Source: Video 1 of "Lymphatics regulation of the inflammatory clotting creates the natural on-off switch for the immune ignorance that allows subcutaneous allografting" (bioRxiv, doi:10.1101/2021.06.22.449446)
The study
The authors examine how lymphatic collecting vessels in mouse ear skin keep lymph fluid, using injected clotting factors, toxins or light-activated drugs, and test how this affects drainage and grafts.

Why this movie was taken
It follows lymphatic endothelium after photodynamic therapy (PDT). Visudyne (liposomal verteporfin), injected into the ear skin and drained by some collectors, generates short-range free radicals when irradiated with laser light. The exposed dorsal ear skin of a living Prox1-Tomato mouse is filmed by fluorescence stereomicroscopy. Red is Tomato, a cytoplasmic protein in lymphatic endothelial cells. Collagen IV was also stained but is not shown. Single panel: the paper calls a vertical afferent collector the internal control (irradiated and imaged, but without photosensitizer); the horizontal lymphatic appears to be the vessel that drained the drug. Imaging began 10 min after PDT, one frame per minute; the printed clock runs from 8:58 AM to 12:49, about 3 h 51 min, although the caption says 5 h and mentions timer faults. Scale bar 75 µm.

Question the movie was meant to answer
What happens to the endothelial cells of the collectors in the hours after PDT, and does it differ between vessels with and without photosensitizer?

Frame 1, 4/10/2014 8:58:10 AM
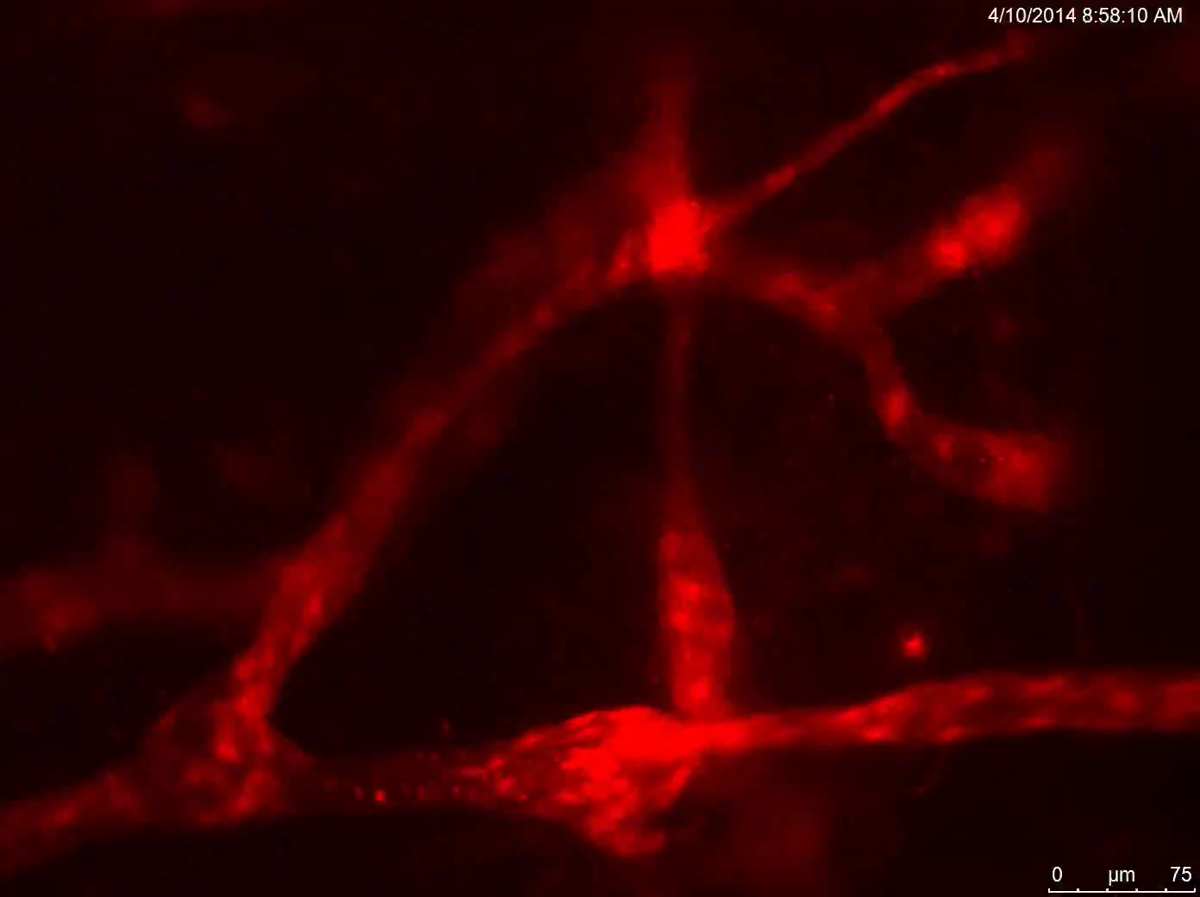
The lymphatic endothelium here forms connected drainage tubes in the living mouse ear: a horizontal collector, the vertical afferent that joins it, and arching side branches. Collectors carry lymph out of the skin through one-way valves, normally helped by contractile muscle. That muscle, the basement membrane and the lymph are unlabelled, so we see only the endothelial lining. Tomato fills the endothelial cytoplasm, so a cell whose membrane ruptures should lose its signal even if its collagen IV sleeve remains.

Light-activated verteporfin makes radicals that act over very short distances, so death should be confined to endothelium that took up the drug. The irradiated but drug-free vertical afferent tests whether light alone does harm.

About 10 minutes after PDT, most of the endothelium still holds its cytoplasm, with continuous labelled walls along the afferent, the arch and much of the horizontal vessel. The bright, swollen junction where the afferent enters probably holds a valve, since valve endothelium is known to express high Prox1, though overlapping walls would also brighten it. Just beside it, one stretch of the horizontal collector is dim and beaded with small puncta. Its cells may already be fragmenting, but without a pre-treatment frame, earlier damage or naturally sparse labelling remains possible.

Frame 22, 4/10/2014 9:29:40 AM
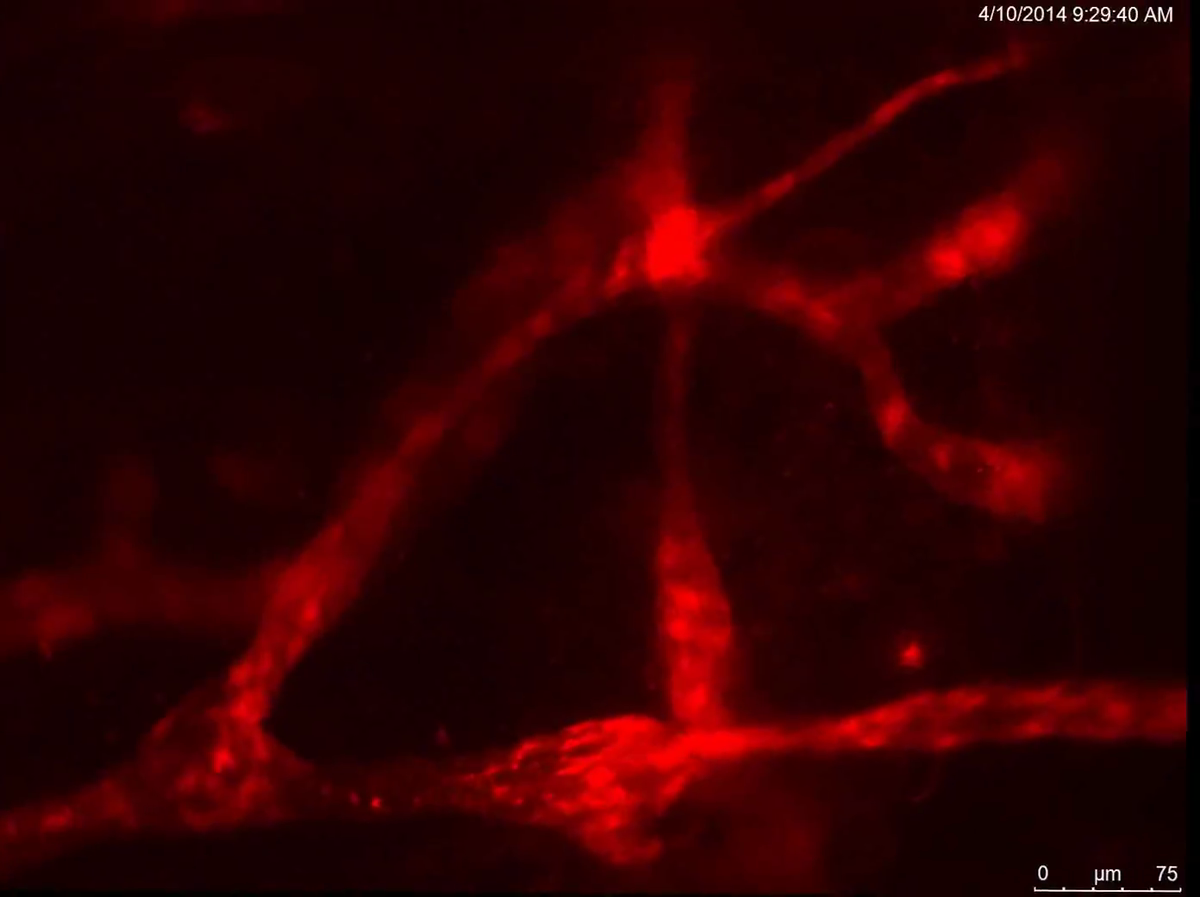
The endothelium of the horizontal collector is starting to lose its even sheet and its first cytoplasm, while the drug-free afferent holds steady. At the junction, the nearly solid bright lining has gradually resolved, from about 9:15, into separate elongated strands with dark gaps between them, and it has lost roughly a tenth of its Tomato. Where the arch joins the collector, cells also draw in toward rounder clumps. The collector beyond the junction has barely dimmed. The cells are probably shrinking or retracting from one another, with a few beginning to leak. In other endothelia, photodynamic radicals are thought to disturb the cytoskeleton and junctions before cells die.

Most of these cells still hold Tomato, so widespread membrane rupture has not happened yet. The afferent and the arch keep their pattern and even brighten slightly, which argues against light, bleaching or imaging alone causing the change. The dim, beaded stretch keeps scattered puncta without refilling or clearly breaking down further. That fits damage done before imaging began, but sparse labelling is still possible.

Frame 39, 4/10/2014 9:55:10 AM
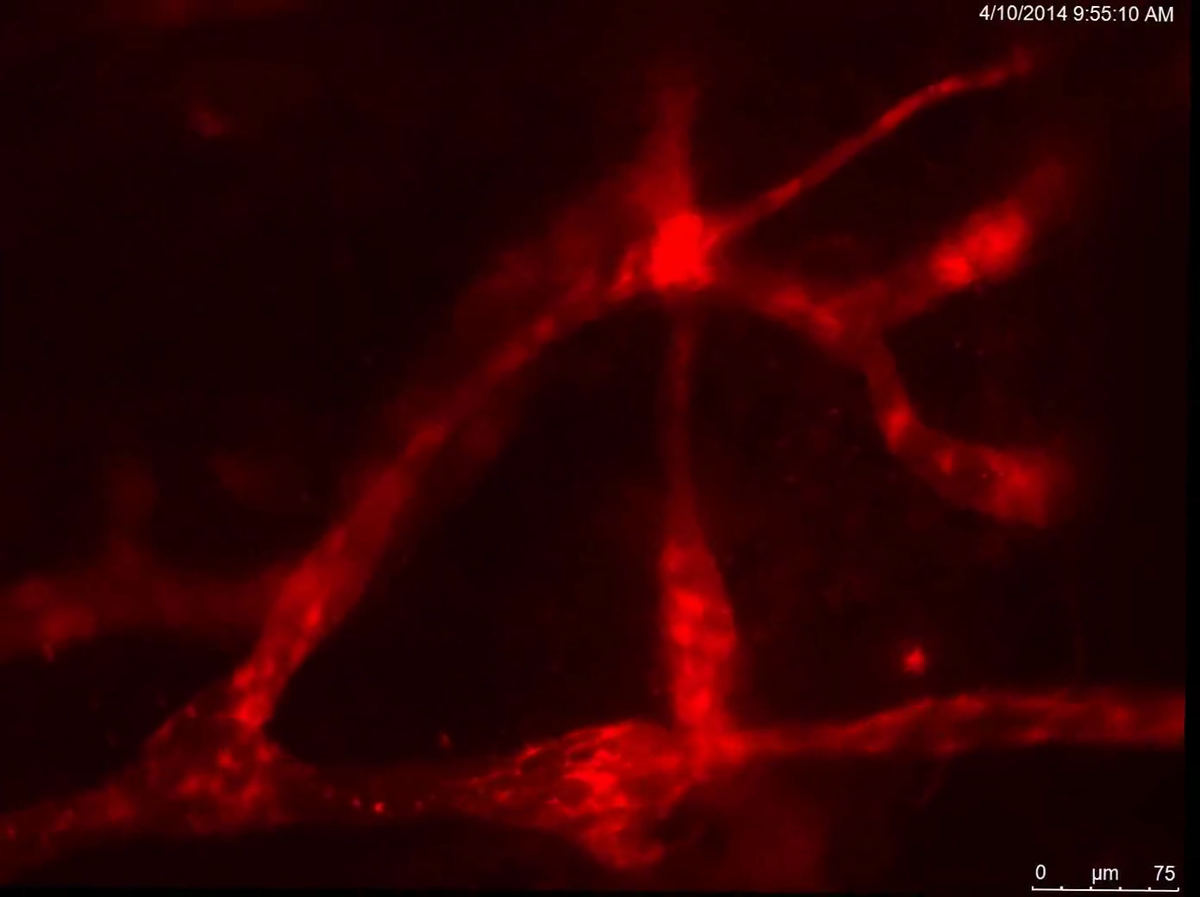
The horizontal collector's endothelium is now losing cytoplasm, not only pulling apart, and it does so in two ways. Beyond the afferent's junction, the whole wall dims smoothly over the 26 minutes and has lost about a third of its Tomato, leaving a fainter but continuous tube. The junction, which began fading earlier, is down by a similar amount. On the far side, around the arch's foot, single cells behave separately. They pull away from the arch and round into clumps. One at the vessel's edge pushes out a small round bud from about 9:45, brightens, and is dimming within minutes by 9:55. The bud is probably a membrane bleb, and the brightening a contraction that concentrates Tomato before the membrane gives way.

Radical attack on membrane lipids is a likely cause of both patterns. The smooth decline fits many overlapping cells leaking at different times. The drug-free afferent keeps its brightness and pattern right down to its base, which now stands out against the fading collector. That argues against bleaching or general light damage. The already beaded stretch barely changes.

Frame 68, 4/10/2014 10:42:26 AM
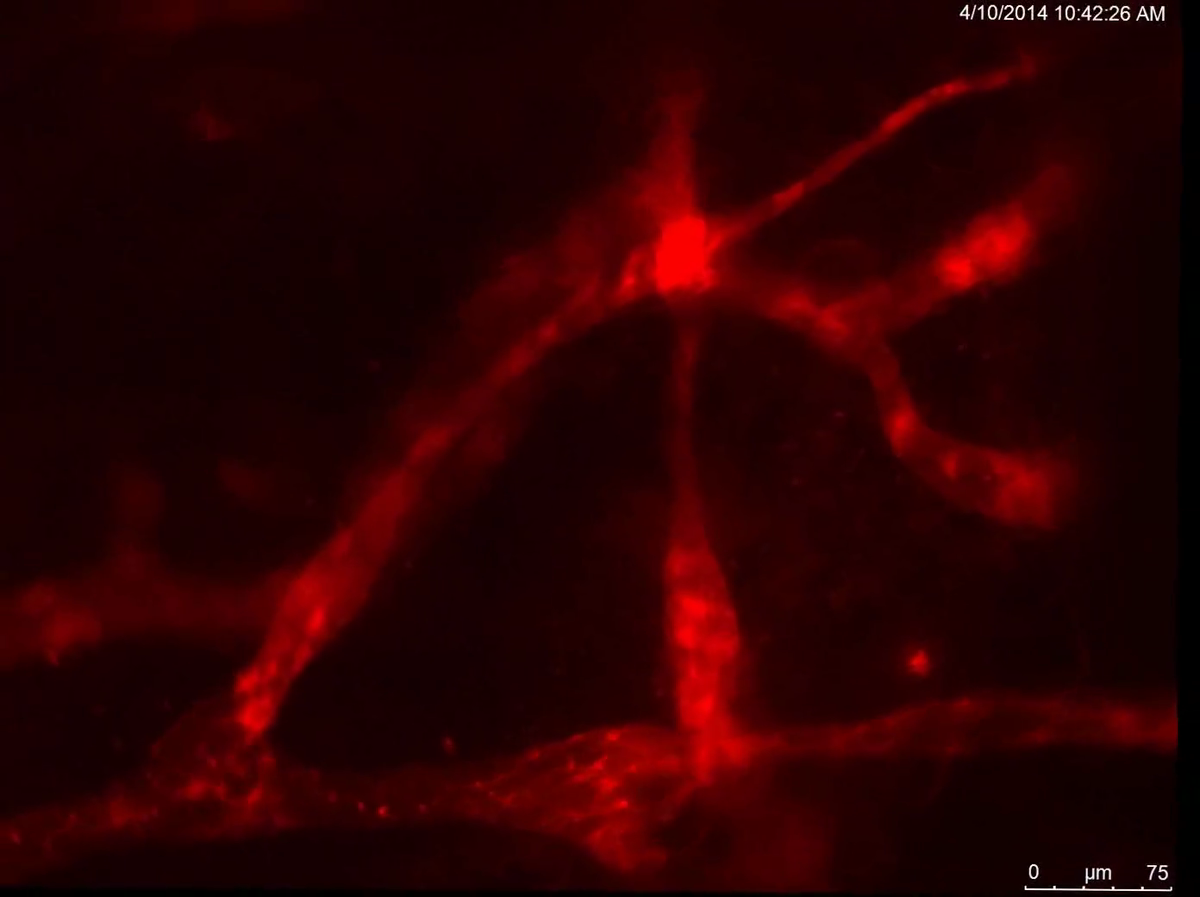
The endothelium that still held Tomato along the horizontal collector is now emptying too, and some of its cells switch off abruptly. The budding cell at the arch's foot goes dark within a few minutes, by about 10:00. A bright clump at the afferent's junction holds almost steady until about 10:14, then loses much of its signal in some five minutes. Another clump at the arch's foot drops at about 10:36 to 10:41. The rest of the junction and the collector beyond dim more smoothly, to about half or less of their starting signal, leaving haze, thin strands and puncta. A sudden loss fits membrane rupture that lets soluble protein out at once. In earlier mouse-ear work, nuclei in drug-draining collectors took up propidium iodide by 1.5 hours after PDT, a sign of necrosis (PMC3978193). The puncta are probably blebs, fragments or trapped protein, and the tube keeps its outline, perhaps supported by the unseen basement membrane.

Where the arch meets the collector, the collector's wall fades to a speckled remnant while the arch's endothelium just above stays bright. The afferent also ends abruptly against fading cells. Such sharp borders fit short-range radical damage in drug-exposed endothelium, and argue against bleaching. Valves may have kept drug out of both branches, but no valve or flow is visible.

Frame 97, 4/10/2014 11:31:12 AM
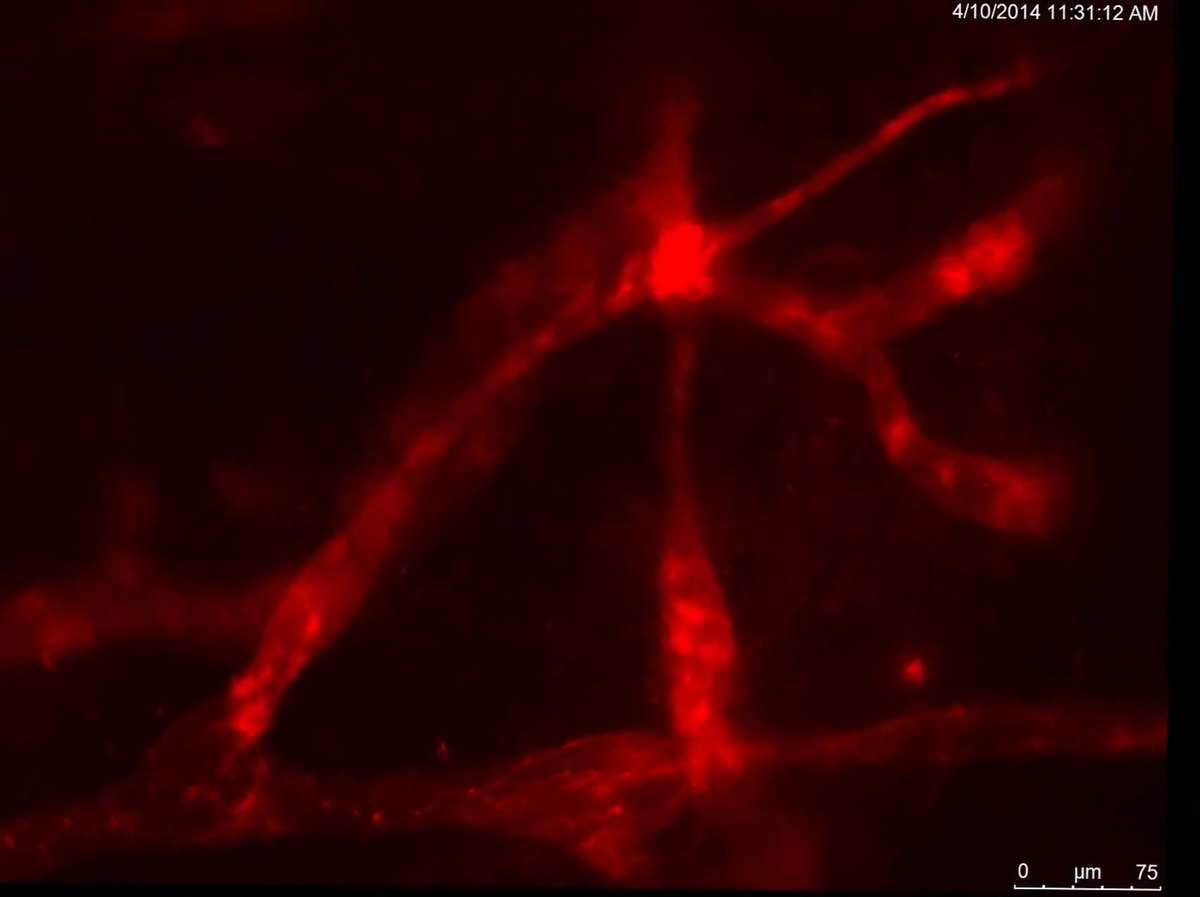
The drug-exposed endothelium is in a late phase in which the last distinct cells empty while the remnants dwindle. In the collector past the arch's foot, cells that had held or even gained brightness over the previous hours go dark within minutes of each other, between about 11:18 and 11:27. Such late, sudden loss fits the rupture of cells that had survived, contracted or swollen, until their membranes failed. Beyond the afferent the remaining signal only creeps down, leaving a thin, faint tube. At the junction and the arch's foot, many puncta weaken while fine strands and one compact bright cell persist. Blebs or fragments would weaken this way if they were leaking, being degraded or being carried off, but debris clearance cannot be seen here.

The drug-free afferent and the arch keep their brightness, shape and internal pattern right to their borders with the failing collector, so the injury has not visibly spread to them about two and a half hours after imaging began. Nor do these surviving cells visibly extend into the damaged lining. Endothelial repair by migration or division would probably take longer than this.

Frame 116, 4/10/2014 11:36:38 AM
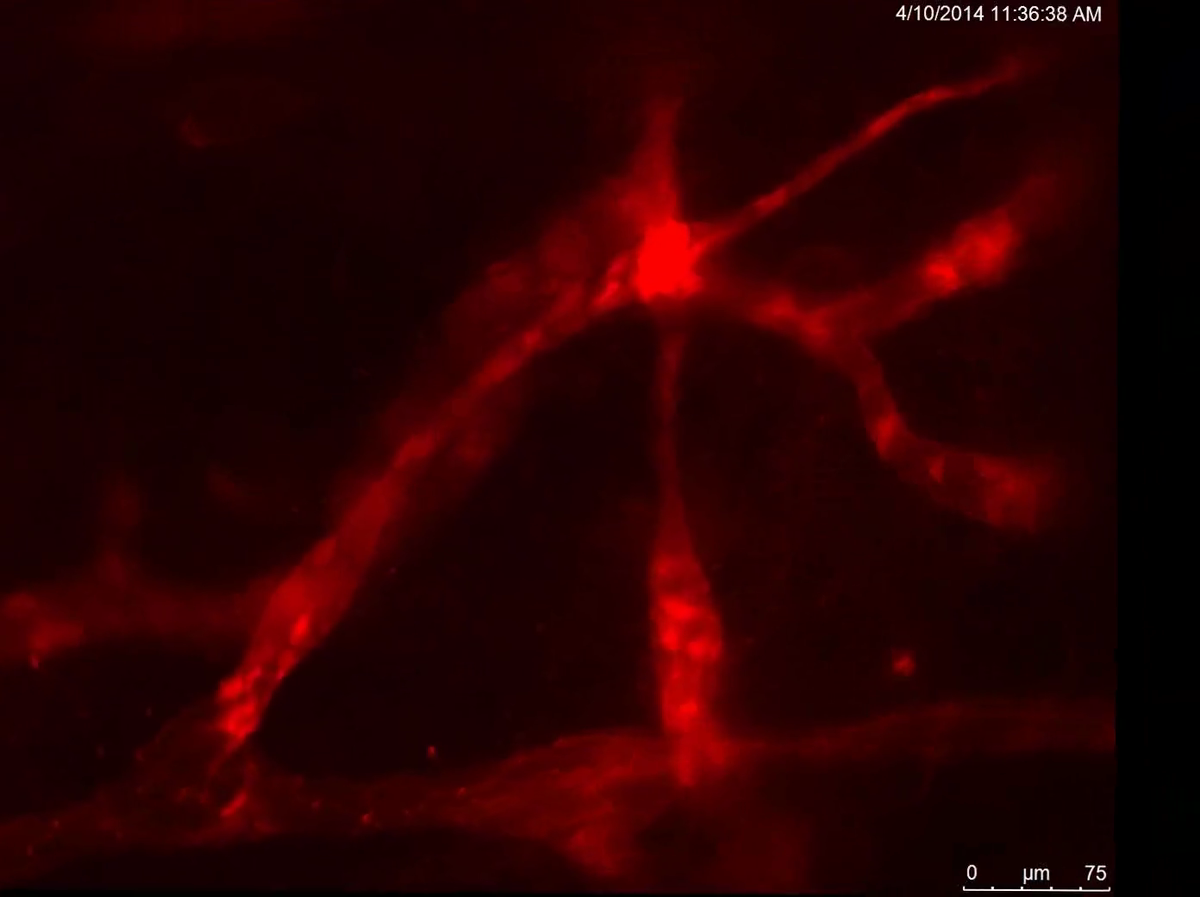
The drug-exposed endothelium changes little in this interval apart from a slow further loss of its puncta. The collector past the arch's foot keeps dimming and loses small bright spots, so the last fragments there are probably still leaking or breaking down. One compact bright cell at the arch's foot still holds its Tomato.

The collector beyond the afferent does turn from a defined thin tube to a haze, and the junction's strands blur, but most of that comes in a single step, at about 11:36:20. In the same step the afferent's base, an isolated spot outside the vessels and the ends of the side branches dim, while parts of the arch become brighter. Cells in such different vessels would not leak at one instant, so this is probably a shift in focus rather than a burst of death.

The afferent and arch keep their bright, patchy endothelium right to the injured borders, and no cells visibly advance into the damaged lining. The printed clock gives about five minutes, but the number of frames and the usual amount of change between them suggest nearer half an hour, so the clock is probably one of the reported timer faults.

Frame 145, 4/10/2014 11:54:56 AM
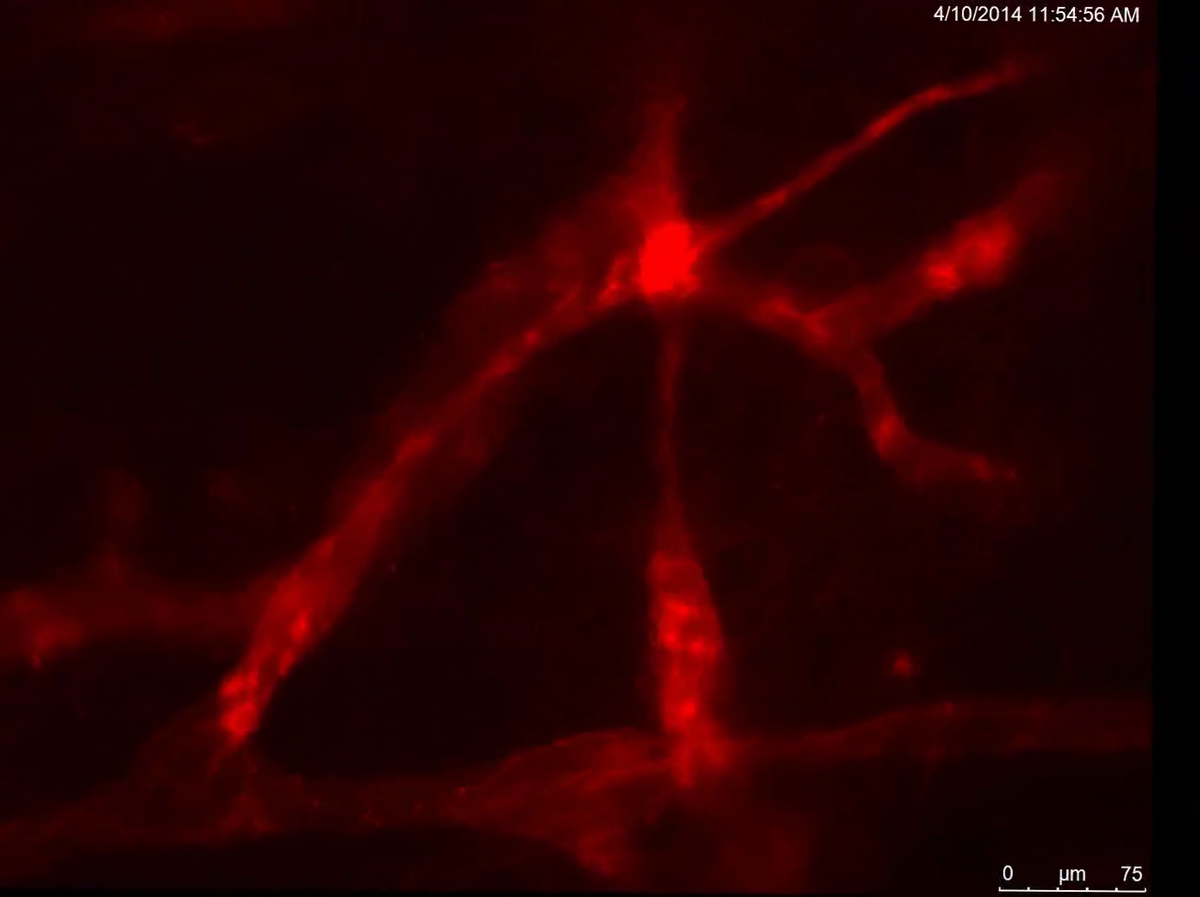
The endothelium at the far end of the lower side branch, away from the treated collector, now empties, which the earlier picture of stable neighbours did not predict. The cell just beyond the bend goes first, losing its Tomato within two or three frames. The bright cells at the end follow over the next half-dozen, leaving a thin, dim, tapering remnant with roughly a fifth of the branch's starting signal. The sister branch loses only a few percent, and the segment above the bend stays bright and sharp, so defocus or bleaching cannot explain it. A lumen collapsing on intact cells would look brighter, not dimmer. Membrane rupture is the likely cause, perhaps because this end also drained some drug, but the drug is not imaged.

In nearly the same frames, the last compact bright cell at the arch's foot also switches off, leaving a haze. Both places therefore hold cells that kept their cytoplasm for hours and then lost it abruptly. The clock puts this between about 11:37 and 11:40, but it is jammed here, and the frame count suggests some ten minutes.

The control afferent dims by less than a tenth and keeps its cell pattern, so its endothelium still shows no clear harm from light alone.

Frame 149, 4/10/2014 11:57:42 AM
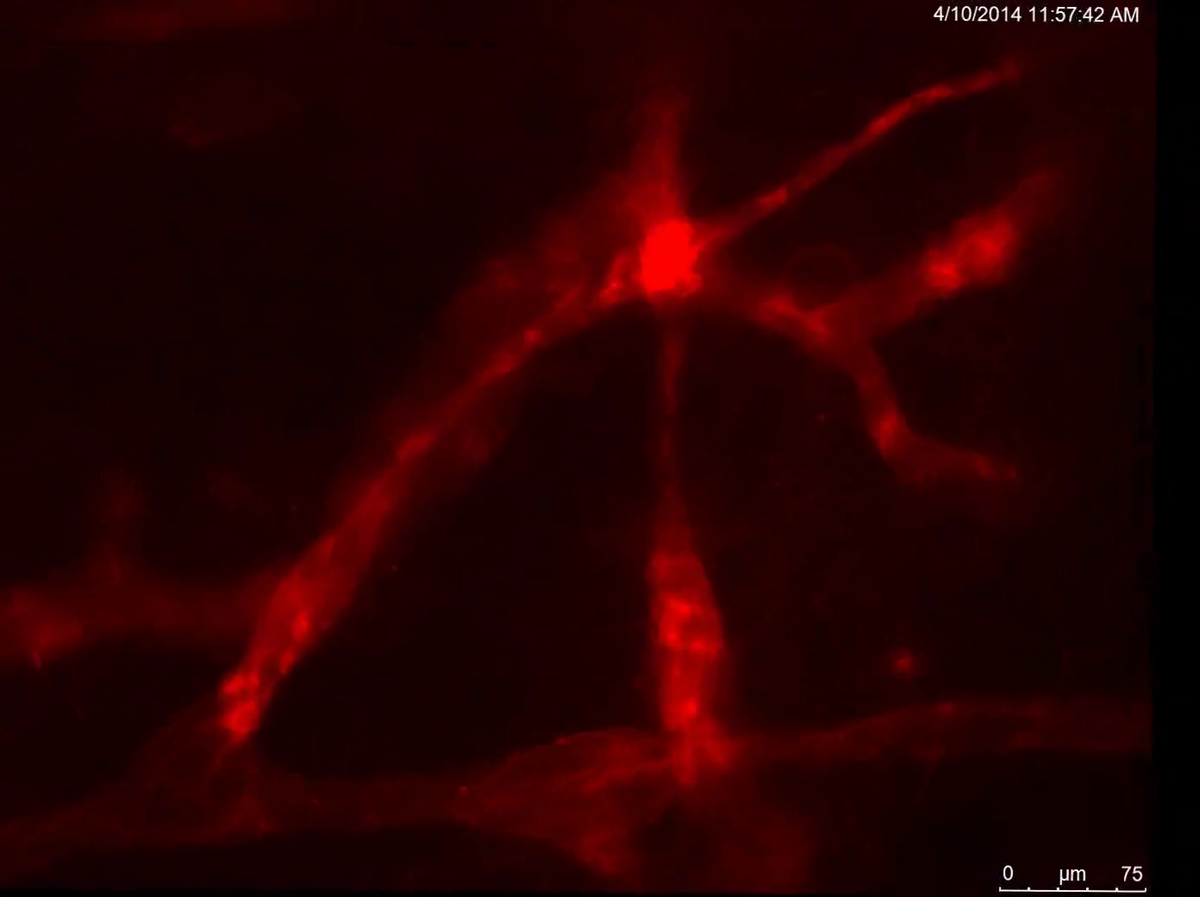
The endothelium shows no clear new change over these three minutes, so both the injury and its boundaries are holding. In the lower side branch, the tapered end beyond the bend keeps its width and faint signal, neither emptying further nor refilling. A quick loss followed by a plateau is what cells that ruptured and have little left to leak would show. It differs in pace from the collector beyond the afferent, whose overlapping cells faded over tens of minutes, but resembles the single cells that switched off around the arch's foot.

The treated collector stays a faint, hazy tube, so most of its leakable protein has probably already gone. The drug-free afferent and the arch keep their cytoplasm right to the damaged border, and no cells visibly move in to replace the lost lining.

